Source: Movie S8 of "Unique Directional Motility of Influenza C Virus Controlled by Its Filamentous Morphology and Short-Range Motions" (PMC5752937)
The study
The authors film single, unlabelled influenza C virus particles on glass coated with bovine mucin, a fixed layer of viral receptor, with no cells present. They compare two strains, Ann Arbor/1/50 (mostly filamentous) and Taylor/1233/47 (mostly spherical), to test how particle shape and strain relate to behaviour on the surface.

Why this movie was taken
A small fraction of Taylor particles are short filaments, so they let shape be examined within this strain. No drug or antibody is mentioned. Imaging is surface reflection interference contrast microscopy (100x objective, room temperature, 25 to 27°C): particles show as dark objects on a grey, noisy background, and the dark image reflects the part adhering to the glass. Single grey panel, no colours. Images were acquired every 1 s; the movie plays at 100x speed. No clock is printed. Scale bar (black, lower right) 1 µm.

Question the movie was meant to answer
How do the position, orientation and appearance of a short filamentous Taylor virus on the mucin surface behave over time?

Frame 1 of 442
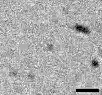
A single short influenza C filament is lying on a carpet of its own receptor. Its envelope carries one kind of spike, HEF, which from other work both binds 9-O-acetylated sialic acid and, through a separate esterase site, removes that acetyl group and so destroys the receptor. The spike also mediates fusion, but with no cell present only binding and cleavage should matter here. Bovine mucin is rich in this sugar, and because it is fixed to the glass, the virus cannot drag its receptors along. Each bond is probably weak, so many spikes would hold the particle together while individual bonds break and reform. Whether the esterase changes the surface beneath the virus enough to affect where it binds next is what its position and orientation over time may reveal; thermal motion alone could also shift a loosely held particle.

At the start the filament is adhering along much of its body: its contact is a continuous dark rod about 0.7 µm long, lying obliquely. A compact, round dark particle about 1.5 µm away is probably a spherical virion, and the fainter spots may be weakly attached particles or surface debris. One frame cannot show whether either virus is moving or anchored.

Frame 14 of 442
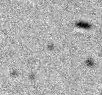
The filament is attached but not anchored: it pivots and slips sideways while staying flat against the mucin. Its end nearer the round particle swings away first, turning the rod by roughly 20° over the first few frames. It then holds almost still before making another small sideways step with a slight turn back. The net shift is about 0.2 µm, mostly across its long axis, and its contact stays continuous. Probably HEF bonds release in some places while others hold and new ones form alongside, allowing rolling or sliding without detachment.

The round virion also moves about 0.2 µm, mostly early and in a different direction, and its contact becomes paler, perhaps because it is held more loosely. The faint spots keep their places, ruling out stage drift and making them more likely debris or immobile material than loosely attached virus. Steps this small could still be thermal wobble on loose tethers; esterase-driven movement is not yet shown.

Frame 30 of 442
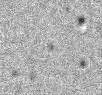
The filament has let go at one end and is now tethered by the other, so its grip is a set of local contacts that can fail one part at a time. It lies almost still at first; then the contact at the end farther from the round virion pales, and that end swings further away and darkens again as it re-grips, tilting the rod by roughly 30°. The opposite end then lifts abruptly, between one frame and the next. Only a round contact remains at the re-gripped end, and the bright patch beside it is probably the raised body, seen by interference at a greater height, rather than a lost piece.

Release at alternating ends would let the virus step without leaving the surface. HEF's esterase may have weakened binding beneath the lifted end, but spontaneous bond breakage with thermal swinging fits equally well.

The round virion has crept sideways another 0.3 µm while the faint spots stayed put, so a spherical particle also moves without detaching.

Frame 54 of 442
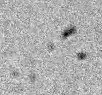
The filament is walking by exchanging its holding end, which supports the earlier idea of release at alternating ends. From its single tether it comes down at full length within about three frames, turned by roughly 75° from where it lay before lifting, so the bright patch was its raised body on the move. The end farther from the round virion then stays put as a pivot while the near end sweeps on by roughly 30° in the same sense. Next the pivot end lets go, leaving for about four seconds a pale, round contact where the sweeping end had gripped. The body comes down on the far side of that contact, shifting the virus about 0.5 µm along its axis. Probably it flipped end over end, though sliding lengthwise is possible because its two ends look alike.

A flip places fresh HEF spikes on new mucin, possibly where fewer receptors have been cleaved. Esterase could bias such steps forward, but this one step does not show it.

The round virion almost loses contact twice, then re-grips darkly and moves about 0.3 µm, so partial release also accompanies movement of a sphere.

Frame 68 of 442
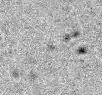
The filament has released its middle while both ends keep hold, so release is not confined to the ends. It lies flat and nearly still at first; then one end pales, and soon the whole contact fades to two weak spots about half a micron apart. Both darken again, but the stretch between stays pale. The spots keep similar spacing and alignment while the virus settles about 0.2 µm sideways, so they are probably the two ends of one particle, bridging the mucin with a slightly raised body. Two joined spherical virions could look similar.

HEF's esterase may have thinned the receptors under the body, leaving the ends to find intact ones; thermal bending or uneven mucin could do the same. This step is sideways, not another end-for-end exchange.

The round virion creeps about 0.25 µm toward the filament. It almost loses contact once, then re-grips strongly close by, so some tether probably survived.

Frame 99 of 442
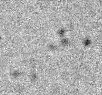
The filament takes another large step by swinging about one end, again holding on by a single local grip. It first lies flat as a continuous rod, which makes one particle with a released middle more likely than two joined spheres. Within one frame it then lifts until only a weak round contact remains, at the end nearer the faint immobile spot, and it hangs there for about ten seconds. That end stays roughly in place while the body comes down on its other side, turned by about 80 to 90° with its centre shifted roughly 0.4 µm.

The new contact is bent at first, so the body may be curved or only partly settled. Soon its middle pales, again leaving two gripping ends about half a micron apart. Because this recurs at a new place, a property of the particle, such as its curvature, now seems likelier than uneven mucin. Esterase cleavage beneath the body still fits, and thermal swinging could supply the motion.

The round virion keeps a variable grip and moves about 0.4 µm, mostly late and away from the filament: its contact vanishes for a single frame and returns about 0.25 µm away. The two particles therefore move independently.

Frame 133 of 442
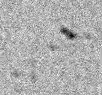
The filament re-grips along its whole length, so its lifted middle was a reversible state. The two gripping ends barely move at first; the gap between them then darkens into a continuous rod, on or very near the mucin it had been bridging. That weakens both a permanent bend and a fully stripped receptor patch under the body. Flexing, or rolling that brings a different face of HEF spikes down, fits better, though the small shift may also have reached intact receptors.

With the body down, the filament pivots again, mostly in one quick step of about 25° between two frames. The end farther from the round virion stays almost in place, while the nearer end sweeps about 0.3 µm. Contact is continuous before and after, so a full grip does not anchor the virus: bonds must still be turning over.

The round virion creeps about 0.3 µm, coming close to the filament's swinging end, then loses nearly all its contact and shifts away. It has probably loosened its grip; whether the two touched is unclear.

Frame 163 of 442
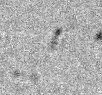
The filament takes another one-ended swing, and this time the weakening before it can be followed. The contact first thins in the middle, then fills in again, so not every partial release leads to a step. Next the end nearer the round virion pales over about ten seconds and lifts. The opposite end also weakens until it is a faint tether, lasting about nine seconds, with the raised body beside it seen as a bright patch. This progressive loss suggests HEF bonds were breaking faster than they reformed, through cleaved receptors or chance.

The body then comes down within a single frame on a new bearing, turned by roughly 80 to 90°, while the tethered end hardly slips and then grips darkly again. The other end lies against the faint immobile spot, so its own grip is hard to judge. Landing is faster than release here, as expected if thermal swinging delivers the body to mucin it can bind.

The round virion alternates pale and dark contact and ends about 0.5 µm farther away, so any touch left no lasting link.

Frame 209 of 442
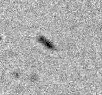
The filament now turns mostly by small pivots instead of dangling from one end, which again shows that strong contact does not anchor it. Its contact first fails in the middle, leaving two weak ends, and after the old tether end lifts for about a second it returns as a dark, continuous rod turned by roughly 40°. From there it turns the same way in small steps, mostly fully gripped. The end that had been the tether travels furthest, about 0.9 µm, while the other shifts less, so the ends have swapped roles.

That less mobile end leaves the faint immobile spot, exposing it. The middle then pales again for about six seconds, leaving two weak ends, and in one frame the rod drops back about 30° over the spot with a dark grip. Net, the virus has turned about 75° and moved roughly 0.5 µm. Esterase could bias stepping toward intact receptors, but the reversal onto recently occupied mucin suggests that patch still binds, though the spot blurs the contact there.

The round virion nearly lets go for several seconds, re-grips at the field's edge and leaves view. A dark spot at the opposite edge is probably another particle.

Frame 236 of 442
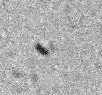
The filament pauses in one place, loosens, then steps sideways, so a long dwell ends in weaker contact before the move. Its body bends at first, with the end over the faint immobile spot swinging by roughly 15°, then straightens and lies nearly still with a full grip. The middle then pales over about four seconds while both ends hold, and for one frame the body lifts, bright, from a single weak end contact. In the next frame the virus is down about 0.3 µm away, mostly across its long axis, turned back roughly 15° and gripping darkly again.

The end that had lain over the spot travels furthest and uncovers it, so that pale mark is the old immobile spot rather than a piece left behind. The new contact looks shorter only because the spot no longer adds to it: at about 0.65 µm it matches the rod at the start, so the whole body is down.

HEF's esterase could have thinned receptors under the resting virus until bonds failed, and a sideways step or roll would put fresh spikes on less-cleaved mucin. But the middle has paled before without a step, so chance bond loss remains possible.

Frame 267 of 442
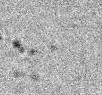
The filament is hanging from one end again after a spell of full adhesion, and may be starting another end-over-end step. It first turns by about 40° in the same sense as the small turn at its first bend rather than its last, so that its end again overlaps the faint immobile spot. It stays dark with only small shifts for about 17 seconds, then within three frames loses almost everything but a weak contact at the end away from the spot. HEF bonds can therefore fail along most of the body almost together.

Five frames later that weak contact persists, while a dark patch with a fainter tail lies on its far side. Together they span roughly a filament's length, as if the body were swinging over its tether onto fresh mucin.

But the dark patch itself is probably another particle. A small round virion that gripped on and off nearby disappears while the filament hangs, and a faint contact shows one or two frames later just where the patch then darkens, about 0.8 µm from its old place. If it hopped there, only the fainter tail can be the filament's far end.

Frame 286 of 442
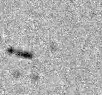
The filament completes its step by lying down on the far side of its tether, so it has probably flipped end over end by about 0.6 µm, then arches up and steps sideways. In one frame the tether joins a dark, continuous contact about 1 µm long. That is half as long again as the filament alone, and a neck divides it into a full-length rod and a round patch, so the filament's new far tip lies against a separate virion.

After about eight seconds the body lifts abruptly and shows as a bright, curved patch for ten seconds. The filament then holds by weak contacts at its two tips, while the virion beside it keeps a dark grip and creeps about 0.2 µm. The end away from the virion darkens first, and the body drops flat in the next frame. Net, the filament moves about 0.25 µm, mostly across its axis, with little turning, while the immobile spots stay put.

Bonds at the tips alone can thus keep the virus from drifting off while its body is free. Esterase cleavage could loosen the middle, but a single sideways step fits thermal motion equally well; whether the neighbour helped hold the tip is unclear.

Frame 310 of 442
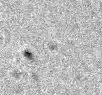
The filament first lies at full length, then peels back from one end while pivoting on the other. The virion at its tip loosens first: it pales, grips darkly for one frame, and fades again without the rod changing length, so it is a separate particle. The rod's end nearest it then draws back, slowly at first and then by about 0.2 µm in one frame, while the opposite end stays almost in place. By the end the contact has shrunk from about 0.75 to 0.4 µm and turned by about 30°. HEF bonds are probably being lost at the peeling edge faster than they re-form, from cleaved receptors or chance; the shrinking contact leaves the body freer to swing.

As the rod shortens, a dark round contact appears about 0.3 µm from the virion's earlier place, out of line with the rod, grips for nine seconds and then vanishes. This fits the same small virion re-gripping and letting go. Losing it does not shorten the filament, which supports the reading that the earlier end-over-end step was the filament's own.

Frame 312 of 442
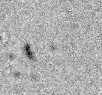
The filament reverses its peeling and re-grips completely, so losing part of its contact leads to neither detachment nor a long dangle. Between one frame and the next its short contact lengthens from about 0.4 to 0.65 µm, its full length at the start, and turns by about 20 to 30°. The end nearer the pair of faint immobile spots stays almost in place, while the other end comes down about 0.3 µm from where the short contact had ended and grips darkly. Probably the remaining HEF bonds acted as a hinge: thermal motion swung the raised part down and spikes bound in quick succession along it.

A round contact also reappears beside the filament, then pales in nearly the same place as the rod lengthens away from it. With the filament now accounted for at full length, this is a separate small virion that repeatedly loosens and re-grips.

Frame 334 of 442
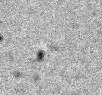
The filament gives up its grip in stages over about 15 seconds, then swings about its last tether and lands facing a new way. HEF bonds weaken first in mid-body: the contact pales and bows, then splits into two end contacts about 0.5 µm apart, with the raised body appearing bright between them. The end away from the paired faint spots lets go next, leaving one weak contact. Within two or three frames a dark, short contact forms on the other side of that tether, turned by roughly 60°. A thin tail still reaches the tether and a bright patch lies beyond, so the body is probably only partly down.

Here release is staged and landing fast, consistent with receptor depletion or chance bond loss followed by thermal swinging.

The neighbouring virion repeatedly loosens and re-grips nearly in place while both filament ends remain visible, confirming a separate particle. It then almost vanishes; detachment or a hop to the new contact is possible, but the tail favours the filament's swing.

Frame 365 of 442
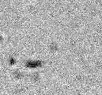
The filament settles, loosens twice, then swings about one end and re-grips at full length. It first comes down where the bright patch had been, lifting again for single frames as it does so, which confirms that patch as its raised body. Its middle then lifts for several seconds while both ends hold, and refills into a continuous contact at least as dark as before. That grip lasts only a few seconds: the middle lifts again, then all but a trace at the end nearer the paired faint spots is lost. About five frames later the body is down, its two ends touching first, turned by roughly 80 to 90°, its centre about 0.5 µm away and the tether close to its new end.

Because the contact recovered fully shortly before the step, the mucin beneath the body could still bind, so complete receptor loss did not force this release. Partial cleavage or chance bond loss remain possible, with thermal motion powering the swing.

A round virion grips about 1.3 µm away and then barely moves. It may be the vanished neighbour re-landing or a new arrival. The particle at the field's edge loosens.

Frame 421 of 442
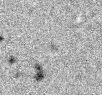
The filament alternates its holding end over successive steps, this time with its body bridging much of the way. From a full grip one end lifts, the body bright beside it, and lands again two frames later turned by about 30°. Its middle then lifts as that end swings back about 80° the other way, toward a faint immobile spot, and binds weakly. The old pivot releases, leaving a single tether that shifts only about 0.2 µm while the free end comes down again on the same side. For about 15 seconds the raised body bridges its two ends. Next that free end disappears and a dark contact forms beyond the tether, over the faint spot. Probably this is an end-over-end flip of about 0.5 µm, though lengthwise sliding fits too.

HEF bonds therefore need hold only at one end while the other finds mucin. Esterase may clear bonds behind, but the uneven directions also suit thermal swinging.

The round virion hardly moves. Far away, another probable particle appears first as a bright, hovering patch, then grips and lets go three separate times close by, probably loosely tethered.

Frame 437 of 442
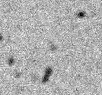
The filament now walks sideways, its ends taking turns to advance, without an end-for-end flip. The end away from the faint spot moves first and bends the body; the other end then follows and uncovers the spot. The leading end next lifts, leaving a short contact beneath a bright raised body, and lands further on. It pales once more before the whole rod grips darkly. The net shift is about 0.35 µm, mostly across the long axis, with a turn of roughly 25°.

Both ends advance in the same direction, away from mucin just occupied. This is what HEF would produce if its esterase thinned receptors behind and new bonds favoured intact ones ahead. So short a run could still be chance, and rolling cannot be seen directly.

The distant bright patch gives way to a weak contact that is lost, then to a dark, round grip, supporting a loosely tethered virion. The other round virion barely moves.

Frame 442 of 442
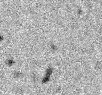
The filament pauses with a full grip: its contact stays a dark, continuous rod with almost no shift or turn. The middle and one end look slightly paler in the last frame, but one frame so close to the noise cannot show whether another release is starting. Earlier dwells ended in renewed stepping, so this is more likely a rest than final anchoring, with HEF bonds probably still breaking and re-forming beneath the body.

The distant virion shows that turnover more plainly. Its dark grip shrinks, recovers for three frames, then drops abruptly to a weak contact only about 0.15 µm away, so it probably still has a tether. The other round virion stays gripped nearby.

Over the movie, the filament pivots, lifts and re-grips without being lost from the surface. Multivalent HEF binding explains this persistence; receptor cleavage could bias the movement, but without an esterase inhibitor, thermal stepping cannot be excluded.

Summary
HEF spikes hold the filament on the mucin through many bonds, probably each weak, so parts of its contact release while others persist. HEF's esterase (known from other work) could deplete receptors beneath it. Times assume one frame per second.

The filament starts flat, then pivots (about 13 s) and lifts onto one end (about 30 s). Tethered swings, some probably end-over-end flips, follow near 33, 53, 86 and 162 s. It then turns and sidesteps, mostly with fuller grip, until about 235 s. Near 265 s it probably flips again, landing beside a small virion, then arches, peels and re-grips, with large swings near 330 and 360 s. It alternates ends up to 420 s, walks sideways, and rests fully gripped at 441 s. At its loosest only a faint, stationary contact remains for several seconds, but it is never lost, and it ends about 2.5 µm, over three body lengths, from its start. Its path is nearly four times longer. The immobile spots shift together by only about 0.15 µm, so slow drift explains little. Round virions also move, unevenly.

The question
The short Taylor filament moves stepwise without detaching, turns repeatedly, and alternates between a dark rod, paired end contacts and a single weak contact. The movie answers this clearly for one particle. Frames 1, 99, 236, 334 and 442 show progressive displacement and changing orientation, with only end contacts at 99 and a short, partial contact at 334. Turns run from about 20 to 90° and go both ways, so the rod does not keep to its axis; some steps are sideways (frames 286, 437). Its wandering looks random, unlike the longer Ann Arbor filament in the sister Movie S3, which stays flat and crosses about 7 µm with little turning. End-over-end flips are only probable because the ends look alike. This movie cannot give the mechanism, or say whether shape causes the behaviour: it has no esterase block and only one filament. In the sister Movie S2, particles become nearly still after anti-esterase antibody, so esterase probably matters, though an antibody could also hinder binding.

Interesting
1. The filament's middle repeatedly lifts while both ends hold (around frames 65, 100, 170, 200, 233, 320 and 345). The ends may bind better, or the body may flex or have depleted receptors beneath it. Full re-gripping in nearly the same place (frames 114, 354) argues against complete depletion. I am fairly sure of the pattern but not of the cause. Cryo-electron tomography of HEF density, plus multi-wavelength interference imaging of body height, would test this.

2. Landing usually takes one to three frames, but release varies: some grips fade over ten seconds or more (before 163 and 334), others fail in a single frame (30, 61, 77, 276). Staged release would fit gradual depletion and sudden release chance bond loss, so both may act. I am fairly sure of the mixture. Compare release times with an esterase inhibitor or esterase-dead HEF.

3. The filament progressed through several positions, yet dropped back onto recently occupied mucin at frame 204. Depletion may be incomplete, or the path random. Confidence is low with one track. Many tracks, tested against a random walk alongside a probe for 9-O-acetylated sialic acid, would show whether virions leave depleted trails.

